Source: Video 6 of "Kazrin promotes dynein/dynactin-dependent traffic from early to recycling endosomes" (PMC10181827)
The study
Kazrin is a vertebrate protein whose loss causes varied developmental defects. The authors made kazrin knock-out mouse embryonic fibroblasts (kazKO MEFs) with CRISPR-Cas9, put back GFP-tagged kazrin C (the shortest isoform) or GFP alone, and studied endocytic traffic. Earlier work by others had placed kazrin in the nucleus and at cell-cell contacts, among other sites.

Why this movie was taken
It is one of two live recordings of where kazrin C is in the cell. The cells are kazKO MEFs making GFP-kazrin C from a doxycycline-inducible construct at moderate level (about 4-8 times the normal kazrin amount). Single panel, greyscale; bright signal is GFP-kazrin C. No other marker is shown. Confocal microscope, 63x oil objective, 37 °C; one image every 2.65 s. The window is 51.2 x 51.2 µm. The caption calls it the juxtanuclear region (beside the nucleus). No clock or scale bar is visible in the frames supplied, and total duration is not stated. The file has 73 frames but only about 16 distinct images.

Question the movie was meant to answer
Where is GFP-kazrin C in living cells, and does its distribution change over time, and if so how?

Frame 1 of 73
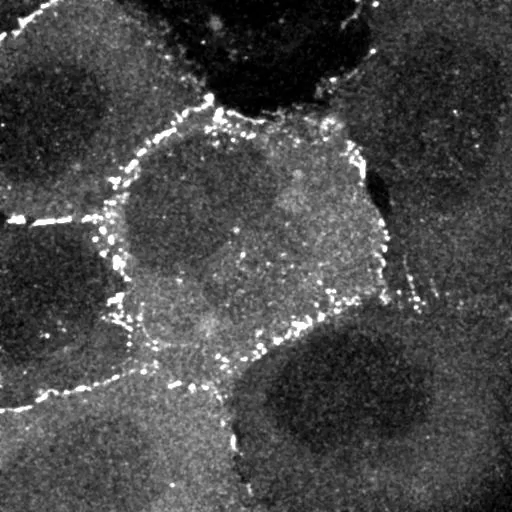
These fibroblasts lack their own kazrin and carry GFP-kazrin C instead, so the signal shows where the short isoform goes when made at a few times its normal level. Kazrin is a cytosolic scaffold-like protein without a membrane-spanning segment, so it has to be recruited to membranes by partners. Other work links it to junctional proteins such as p120-family catenins, and this study asks about its role in endocytic traffic, which in many cells carries early endosomes inward along microtubules toward recycling compartments near the nucleus.

At this moment kazrin C is split between a dilute cytoplasmic pool and concentrated sites. The strongest lie along borders between neighbours, as beads and short bars ringing the central cell, probably cadherin-based contacts broken into clusters, as is common in fibroblasts. Beside the central cell's nucleus lie about a dozen fainter, smaller puncta and a broad patch barely above the haze; they could be endosomes, clustered membranes or protein assemblies, and without a second marker the frame cannot decide. The nuclei are dimmer than the surrounding cytoplasm, at about two-thirds of its level in the central cell, so kazrin C is not enriched there but is not shown to be absent. Haze differs between cells, probably from uneven induction. The coming frames can test whether the juxtanuclear structures move or turn over while the contacts stay put.

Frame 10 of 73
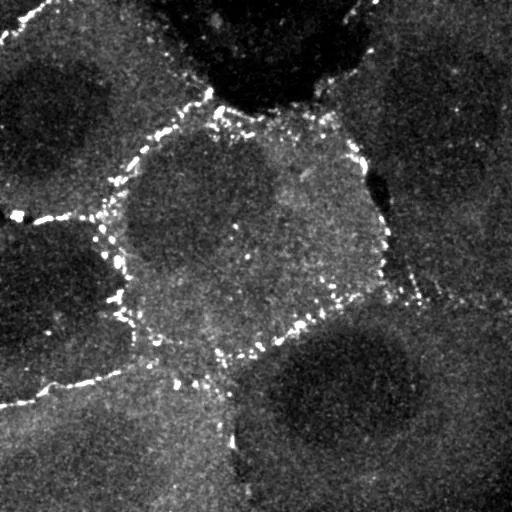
Kazrin C is behaving as two pools: it stays put at cell borders while its small juxtanuclear assemblies change within seconds. If each distinct image is one acquisition, this interval spans only about 5 s. The beads and bars around the central cell keep nearly the same pattern with only slight shifts, as expected for kazrin C held at anchored contacts, although individual molecules could still be exchanging there.

Beside the nucleus, about half of the faint puncta are gone by the first new image and two-thirds by the second, and a few short-lived ones appear in between. Of the two brightest, the one at the nuclear edge moves only about as far as the whole group of cells drifts, while the other shifts by roughly half a micrometre. That is confined motion rather than a long microtubule run, and would suit a tethered endosome or a diffusing cluster. A faint spot next to the broad patch draws out into a bar about 1.5 µm long, perhaps a tubular endosome, but only in one image. The lost puncta may have shed kazrin C or left the thin optical section; several fading together also fits a small focus change. The whole field also dims by about a sixth, probably bleaching, which is too little to erase the brighter lost puncta. No punctum can be followed travelling between a contact and the nucleus. The nuclei remain dim.

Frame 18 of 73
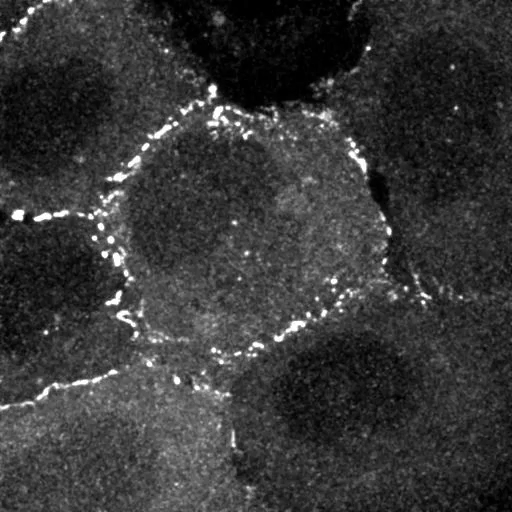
Kazrin C stays mostly anchored, at the contacts and also at its two most persistent juxtanuclear sites. Over roughly another 5 s, both puncta shift less than half a micrometre in the same direction, and their separation hardly changes. Nearby contacts move mostly the same way but less, so passive cell movement or slight drift accounts for perhaps a third to a half of this. I would now favour tethered structures over the freely diffusing clusters I allowed earlier.

Their load is steady too: both puncta keep nearly the same brightness while the haze around them dims by about a sixth, so they are not losing kazrin C faster than the cytoplasm bleaches. The smaller spots still turn over: a tiny one near the nuclear edge is lost and another appears deeper in the cytoplasm. Kazrin C exchange or movement through focus could explain this; the newcomer cannot be linked to an earlier spot. The faint, broad kazrin C patch persists against the nucleus, perhaps marking clustered membranes near the centrosome, where recycling endosomes often gather, but no marker confirms this.

At the borders, some beads fade or re-space, notably on either side of the gap facing one neighbour, consistent with minor local remodelling of otherwise lasting contacts.

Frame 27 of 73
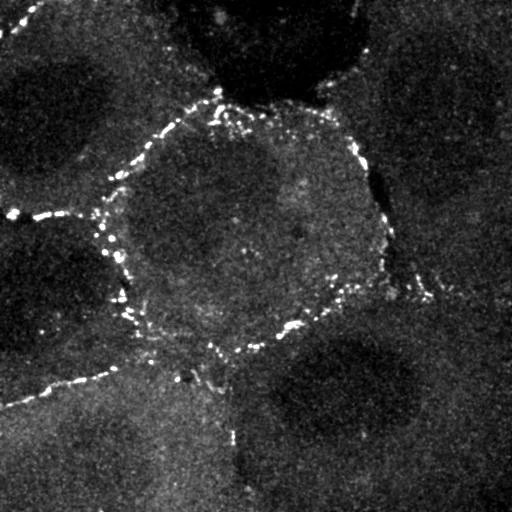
The contacts that hold kazrin C are now being remodelled locally, while most of the border network persists. Over about 5 s, a hooked bar on the central cell's border splits into shorter pieces, and the angular cluster beside it changes shape. Where three cells meet below, a beaded row becomes a thin curved line, probably because membrane there is ruffling or tilting through the optical section, and a small dark pocket beside it deepens, as if the membranes are starting to part; redistribution of kazrin C is also possible. The borders mostly drift the same way, but the central cell's left flank also shifts inward by 0.2 to 0.3 µm while the opposite flank hardly does, so some local deformation is added to the shared drift.

Beside the nucleus, the long-lived punctum at the nuclear edge fades sharply in the latest image, well beyond the dimming of the haze, so it is less stable than I suggested. The second punctum stays nearly in place and now has tiny companions. Loss of kazrin C or movement out of focus could explain the fading. The broad patch persists, with no visible traffic linking it to the border.

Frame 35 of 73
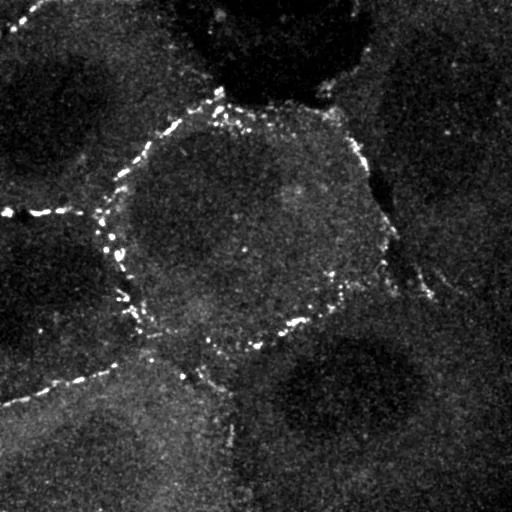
Kazrin C is keeping its hold on contacts that are themselves being deformed. Over about 5 s, a compact triangular cluster on the central cell's border opens into a hook and then into short splayed prongs pointing into the neighbour, while the rounded beads just above barely change. Such prongs probably reflect small interdigitating protrusions or actomyosin pulling on the junction, with kazrin C following the membrane, though tilting through the optical section could add to the effect. On the opposite side, the gap beside the neighbouring cell widens slightly and the kazrin C strip bordering it elongates, which also fits local tension. The thin curved line where three cells meet breaks up again, so it was a transient shape.

Beside the nucleus, the second punctum loses its tiny companions but stays bright and nearly still. The nuclear-edge punctum remains faint without disappearing, and the broad patch persists. Kazrin C therefore still shows no resolvable exchange of puncta between border and nucleus.

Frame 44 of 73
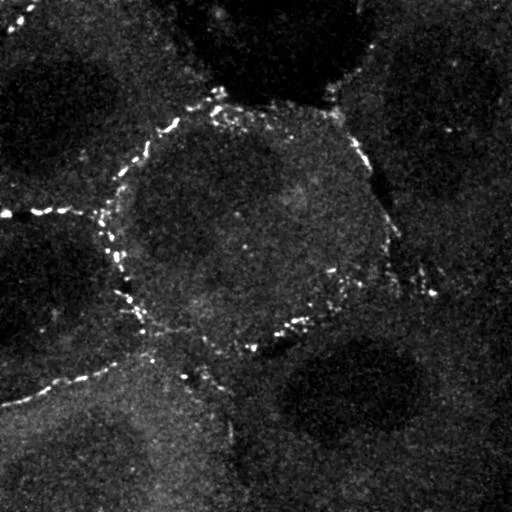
The cells are now changing the spacing between their membranes, while kazrin C stays with the contacts. Over about 5 s, a dark slit a few micrometres long opens between the central cell and the neighbour below, faintly at first and then clearly, and the kazrin C bar above it breaks into separate beads. Actomyosin tension probably parts the membranes between adhesion clusters, with the beads marking points still held, although a membrane fold moving through the optical section could look similar. Across the cell, the lower part of the gap I described as widening partly fills in, and its kazrin C strip contracts to a bright bead with short strands. These gaps therefore seem to fluctuate rather than grow steadily.

The splayed prongs partly realign into a bar, which suits reversible membrane deformation. Beside the nucleus, the nuclear-edge punctum brightens again almost in place, while the second dims only about as much as the bleaching haze and regains a faint companion. Recovery without travel suggests kazrin C rebinding or a return into focus. The broad patch beside the nucleus now stands out more, at about 40% above the neighbouring cytoplasm against about 10% at the start. Kazrin C may be gathering there, although a small change in focal plane could also reveal it.

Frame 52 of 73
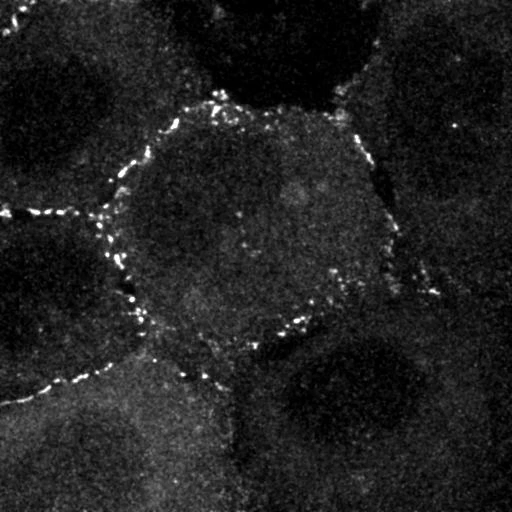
The membranes of the central cell and the neighbour below go on separating, with kazrin C confined to the remaining beads along the central cell's edge. Over about 5 s the slit between them lengthens up the border from roughly 4 to 6 µm. Its persistence and extension favour real parting over the passing fold I allowed, probably by tension on a discontinuous junction, though a tilted edge could contribute. A second dark channel appears between the two cells below, where a short kazrin C bar fades faster than the contacts elsewhere, so that junction seems to be opening too. On the opposite border, the kazrin C bar above the other gap thins toward separate beads, while that gap stays open.

Beside the nucleus, a faint companion about 1 µm from the second punctum flares and then dims again, while the punctum itself hardly moves. Companions have come and gone here before, so this is probably a lasting site, perhaps a tethered endosome cluster whose members exchange kazrin C or move through focus. The nuclear-edge punctum goes on brightening in place against the bleaching haze. The broad patch persists, still without visible traffic to the border.

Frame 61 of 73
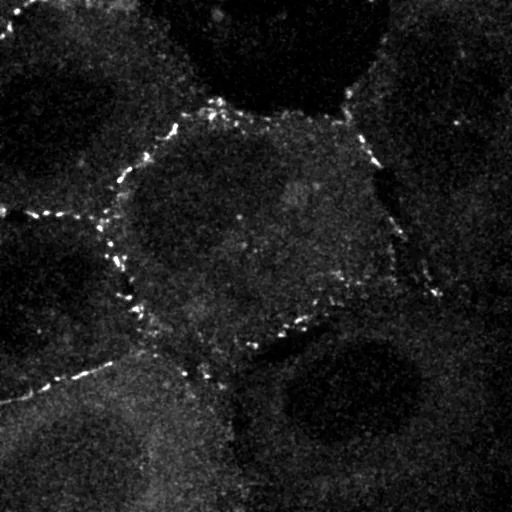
The cells are parting along several borders at once, with kazrin C retained on most edges. Over about 5 s, the slit facing the neighbour below darkens, widens slightly and lengthens further. On the central cell's other flank the older gap extends as a dark channel between two strands carrying kazrin C, and the channel between the two lower cells deepens as its short kazrin C bar almost vanishes. The upper border moves inward by roughly half a micrometre and its loose loop of beads condenses, enlarging the dark space above it by about a tenth, whereas the adjoining bar shifts sideways. Separation on so many sides suggests that cells in the group are contracting or retracting, probably through actomyosin. The signal has by now bleached by about two-thirds, so stress from the imaging light is a possible trigger.

Beside the nucleus, the nuclear-edge punctum holds or gains brightness without travelling while the second fades and its companion remains, so a uniform focus change is unlikely. A diffuse spot sharpens next to the broad patch, ending about half a micrometre closer. This might be a vesicle nearing clustered recycling membranes, but one short step cannot distinguish transport from local rearrangement or movement through focus.

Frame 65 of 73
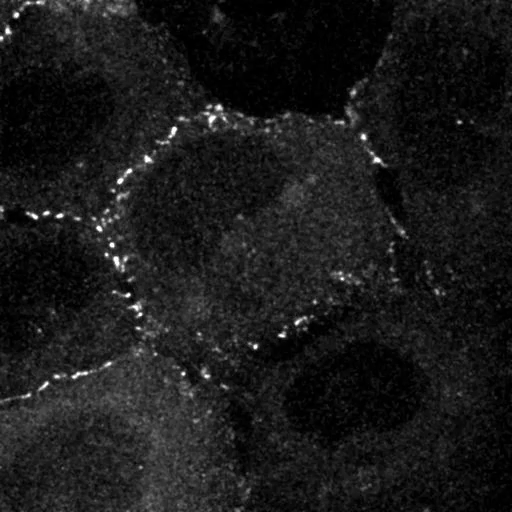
Kazrin C holds its overall distribution over this short interval, probably a single acquisition of about 2.65 s. Beside the nucleus, the nuclear-edge punctum, the second punctum and its companion stay in place but all dim by a quarter or more, far beyond the few per cent lost from the haze, which suits a slight focus change at least as well as kazrin C release. The diffuse spot near the broad patch blurs and shifts by under 1 µm, but along the patch's flank and no closer to it. This weakens my suggestion that it was a vesicle approaching recycling membranes; local wandering fits better. The broad patch itself stays clear of the haze.

The upper border's bead cluster moves inward again by roughly a third of a micrometre, so that cell edge is still deforming, probably under cortical tension. The gaps persist, although they do not all change alike: the slit above the lower neighbour looks less sharply bounded, whereas the channel between the two lower cells is slightly larger. Near the lower corner, beads gather into a tight cluster while the row beyond them fades, consistent with local remodelling or membrane tilting out of the section.

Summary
Kazrin C in these fibroblasts is a cytosolic protein that concentrates at membranes, probably through binding partners. If each distinct image is one acquisition, the movie lasts about 40 s. Throughout, kazrin C formed beads and bars at cell borders, with a dilute cytoplasmic pool, dimmer nuclei, and a few puncta and faint broad patches beside the central cell's nucleus. Within about 5 s most of the initial juxtanuclear puncta were lost. Two lasted to the end nearly in place; one faded at about 16 s and recovered after about 25 s. The broad patch beside the nucleus rose from about 10% to nearly 50% above the neighbouring cytoplasm. From about 11 to 21 s contacts bent, split and formed short prongs. By about 25 s a slit opened between the central cell and the neighbour below, and it was longer by about 32 s; by then a channel was opening between the two lower cells, and the upper edge retracted in the last 10 s. Kazrin C remained in beads along the slit's edge, probably at points still adhering as actomyosin tension parted the membranes. Cytoplasmic signal fell smoothly to about a third, with nucleus and cytoplasm in step, which points to photobleaching. Only changes relative to the haze can therefore be read as kazrin C moving.

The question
The movie answers partly. Location is clear: kazrin C is mainly at cell-cell borders, with a cytoplasmic haze, small juxtanuclear puncta and patches, and no nuclear enrichment, the central nucleus staying at about 70% of the cytoplasmic level (frames 1, 18, 35, 52, 65). This last point is not general: in the companion recording of such cells (Video 7) the nuclei are brighter than the cytoplasm, and one large bright body beside them persists while small particles move near it. Here the overall pattern persists for about 40 s while its details change: borders remodel locally (18 to 35), beads separate as gaps open (35 to 65), most puncta disappear early (1 to 18), and the juxtanuclear patch gains contrast (1 to 65). Persistent puncta fluctuate in place (27, 44, 61, 65). I saw no convincing directed transport and no punctum travelling between border and nucleus. One channel and one optical section cannot identify the puncta as endosomes or separate kazrin C exchange from focus change.

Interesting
1. Contacts keep or lose kazrin C differently as gaps open. Beads persist above the new slit, but the short bar between the two lower cells fades much faster than the other contacts as a dark channel appears there (frames 35 to 65). Kazrin C may stay only where adhesion survives. Several borders part together during heavy bleaching, and blue light can alter cell motility in other cells (PMC8718804), so light stress is a rival cause. Moderately sure of the pattern, unsure of the cause. Image with tagged cadherin and a membrane dye in z-stacks, at lower light dose, with and without myosin inhibition.

2. The broad patch beside the nucleus gains on the cytoplasm, a small spot stays within a few micrometres of it, and nearby puncta dim and brighten without travelling. Kazrin C may be gathering on recycling membranes near the centrosome, as a dim counterpart of the bright body in Video 7; a slow focus change could also raise the patch. Fairly sure of the rise, low confidence in the cause. Co-image labelled transferrin, Rab11 and a centrosome marker in z-stacks, use FRAP on patch and puncta, and depolymerise microtubules.

3. One neighbour-neighbour border stays a thin, nearly continuous line while the central cell's borders are beaded and changeable. Kazrin C may follow junction maturity or tension. Fairly sure of the difference; membrane tilt could contribute. Compare catenin, actin and laser-cut recoil at both types, including in cells with normal kazrin levels.

